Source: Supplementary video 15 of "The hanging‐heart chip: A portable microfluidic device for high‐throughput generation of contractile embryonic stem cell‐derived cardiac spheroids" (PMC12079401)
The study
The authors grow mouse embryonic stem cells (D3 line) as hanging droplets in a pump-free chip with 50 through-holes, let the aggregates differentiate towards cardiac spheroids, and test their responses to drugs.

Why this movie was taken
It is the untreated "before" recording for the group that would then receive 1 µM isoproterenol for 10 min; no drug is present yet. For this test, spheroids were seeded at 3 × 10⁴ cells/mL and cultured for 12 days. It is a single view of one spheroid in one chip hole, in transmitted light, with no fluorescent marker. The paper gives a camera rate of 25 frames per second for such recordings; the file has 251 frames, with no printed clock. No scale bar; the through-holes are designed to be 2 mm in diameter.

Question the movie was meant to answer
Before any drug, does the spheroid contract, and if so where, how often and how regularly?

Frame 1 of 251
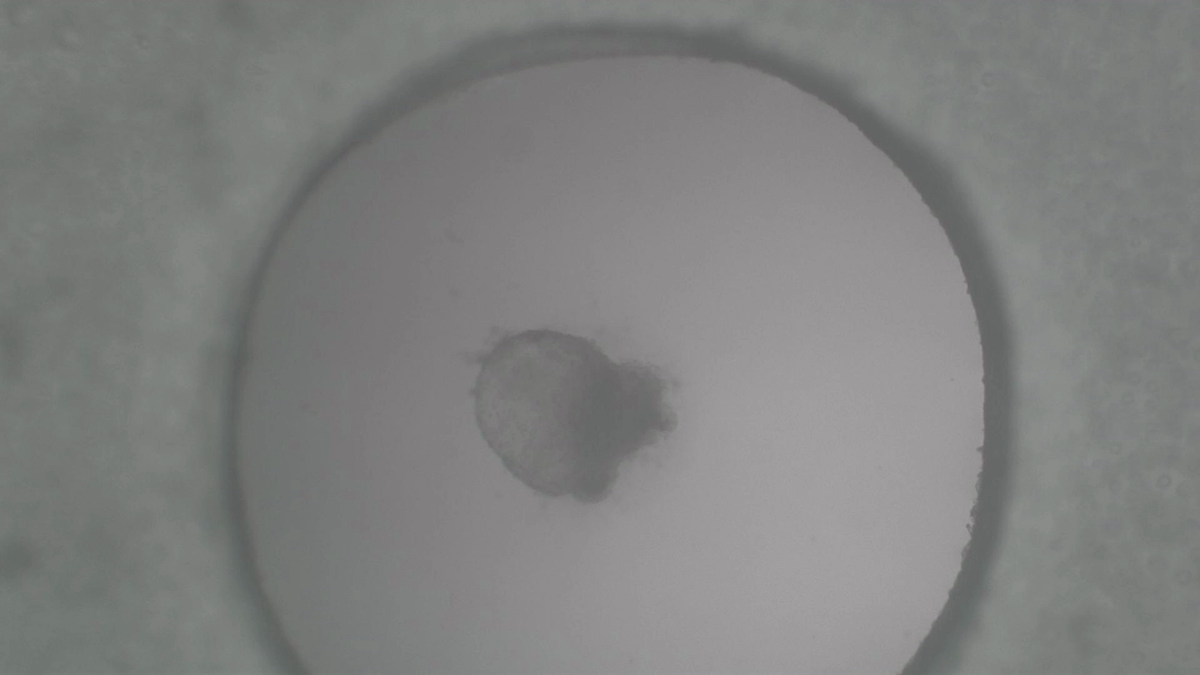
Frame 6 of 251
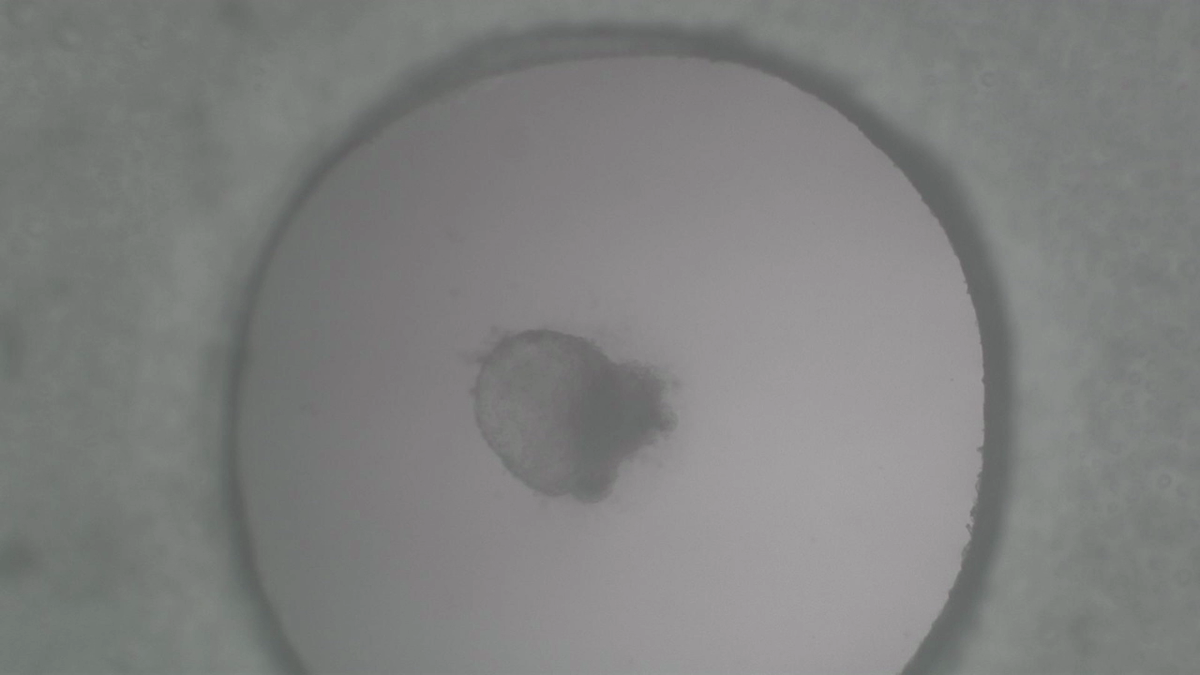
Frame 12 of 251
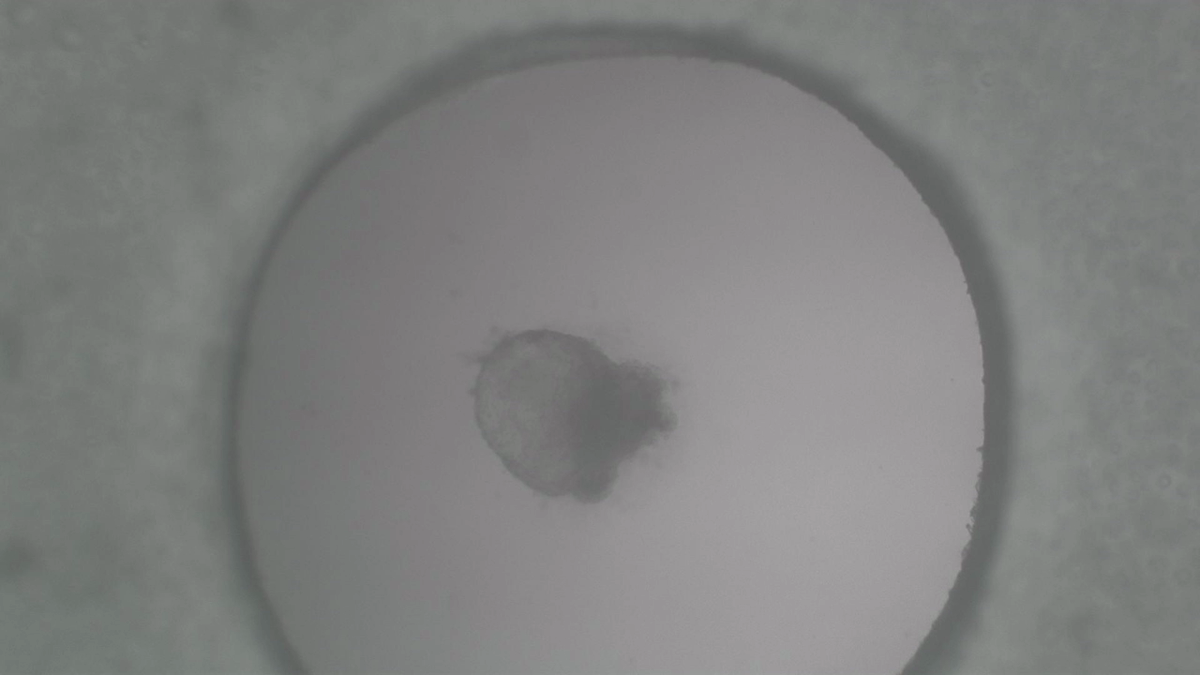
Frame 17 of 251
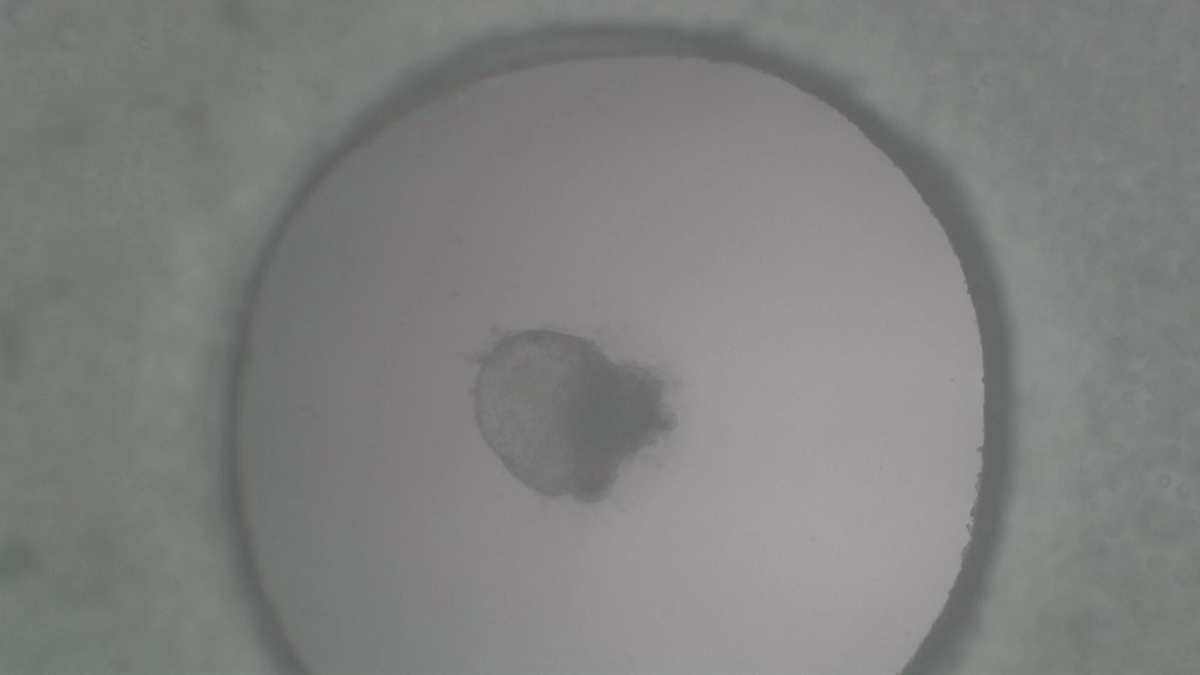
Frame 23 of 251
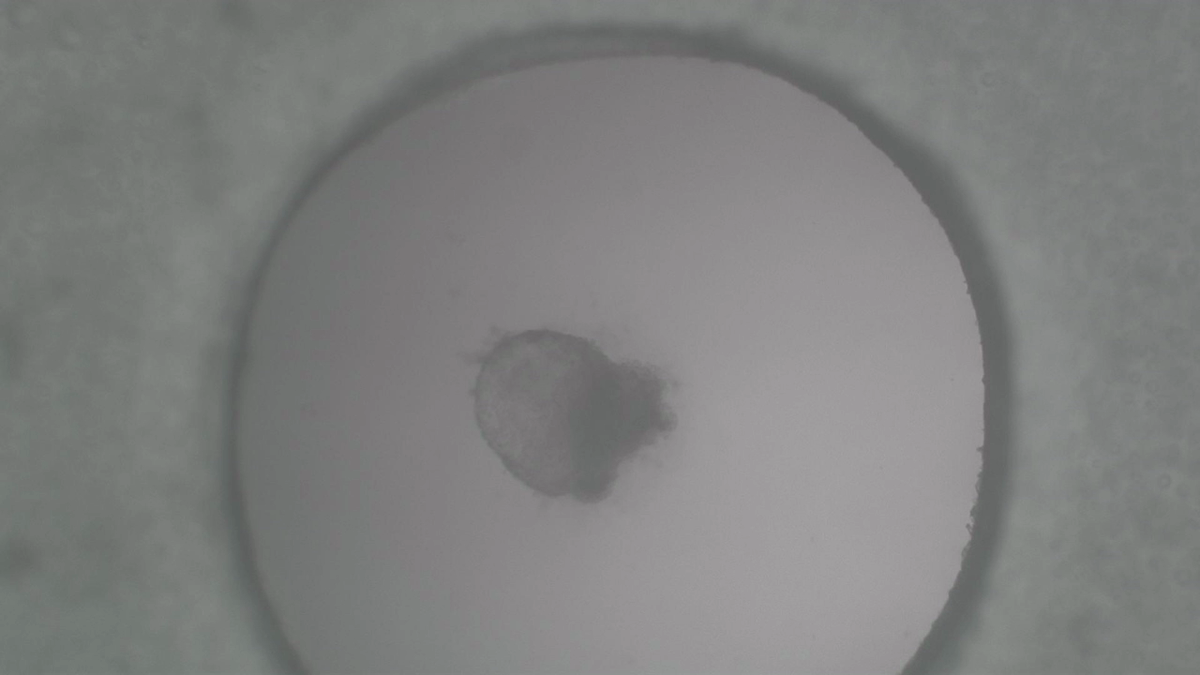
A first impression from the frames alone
The captions of the isoproterenol files may be exchanged, so this may not be an untreated rate. The earlier comparison found that this spheroid's lobe, bud and beating shoulder match the one in the file captioned after 0.01 µM isoproterenol, which beats at about 1.3 per second against 2.1 here. The file captioned after 1 µM instead matches the other group's spheroid. Isoproterenol generally quickens such cells, so a fast recording called untreated deserves checking. The background also says that text and caption numbering disagree. The match cannot be verified from this movie alone.

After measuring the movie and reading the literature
Drug-test movie captions do not match their spheroids
All four movies of the two drug-treated groups carry captions that pair different heart-cell balls as "before" and "after", and the paper's own plots suggest that the one captioned untreated, beating about 2.1 times per second, was probably filmed after the drug.

Original file records could not be checked, so the drug state of this movie is inferred, not seen. What is seen is which spheroid is in which file.

Isoproterenol activates beta-adrenergic receptors and normally speeds immature heart cells; in mouse D3 embryoid bodies, the line used here, 1 µM raised the rate. A fast recording captioned "before" whose partner is slow therefore needs checking.

In 4 of 4 drug-group movies the captions cross spheroids. This file (video 15, captioned 1 µM before) shows one pale cyst with a dark lobe and bud. The same body, turned by 128°, lies in the same chip hole in video 14, captioned 0.01 µM after: spheroid match 0.97, chip texture 0.83 and 0.78 at opposite shifts, best other file 0.64. The three-lobed spheroid of video 13 (0.01 µM before) is that of video 16 (1 µM after): spheroid 0.97, texture 0.94 both ways, others at most 0.47. The hole rim alone was too generic to decide. The 0 µM pair matches itself, as it should.

Videos 13 and 14 repeat every sixth frame; corrected, lamp flicker agrees across files. Rates are 2.12 Hz here, 1.61 in video 14, 2.02 in video 13, and 0.55 and irregular in video 16. The first reader's 1.3 for video 14 was uncorrected.

Figure 5a suggests the order. Its "1 µM_before" trace ends with intervals 1.38, 2.06 and 1.94 s; video 16, captioned "after", opens with 1.39, 2.05 and 1.95 s, very probably the same recording. Video 13 follows "1 µM_after" to 0.010 s per beat, though shuffled intervals do as well in 4.6%. So 2 of 4 files have beat-level support as the 1 µM pair, which leaves this movie and video 14 as the 0.01 µM pair. A rotation of captions by one place fits the plotted rates best of 24 assignments, and renumbering of the medium-exchange film offers a cause, untested.

Against this, this movie is near "0.01 µM_after" in rate (2.12 vs 2.17 Hz) but does not follow it beat by beat, and video 14 fits no trace (1.61 vs 1.83 Hz for "0.01 µM_before"). They may be other stretches or other spheroids. That this movie follows the drug thus rests on rate and pharmacology, about 90%.

This is a labelling error, not new biology. It does not undermine Figure 5. This movie should not be reused as an untreated baseline until the authors confirm its label.

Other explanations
1. Captions right, different spheroids filmed before and after: the pairs cross groups in 4 of 4 files, and file 16 ("after") matches the plotted "before". About 1%.
2. A two-file swap (13 with 15, or 14 with 16): restores pairs, but both spheroids then slow after the drug and file 16 would not be "1 µM_before" in the second, nor 13 "1 µM_after" in either. About 2%.
3. 13 and 16 exchanged as in the rotation, but this movie is untreated and 14 treated (only the 0.01 µM order reversed): cannot be excluded by beat timing; rates fit less well (0.166) and the drug would slow the beat. About 5%.
4. Frame-rate artefact makes this movie look fast: rejected, no repeated frames and agreeing flicker.
5. Figure 5a mislabelled rather than the captions: not excluded without records (about 2%); it would not repair the broken pairs.

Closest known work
PMC12079401 (opened; source): Figure 5 shows isoproterenol speeding beating; same recordings in part, but the movie captions disagree with it.
PMC3732289 (opened), nearest independent paper: D3-line mouse embryoid bodies on electrode arrays, 1 µM isoprenaline raised beating to 5.67 Hz. Same line, drug and direction; plated format and higher rates differ. It is why drug-induced slowing is the less likely reading.
PMC4514823 (opened): does not mention the drug.
PMC11674798 (not opened; abstract): mouse stem-cell spheroids in microwells.
Left as new: only the caption error in this data set, no biology.

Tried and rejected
A check returned nothing and was rerun lighter. Raw principal components were dominated by lamp flicker near 1.1 Hz; row-wise background normalisation was used before timing beats. Rim matching was too generic. The first texture template was clipped at the image edge; a shifted one gave reciprocal matches. Timing residuals with a free offset looked like support for this movie being the plotted "0.01 µM_after" clip; beat-by-beat matching with surrogates rejected that. A search for slowing by isoproterenol gave no relevant title.

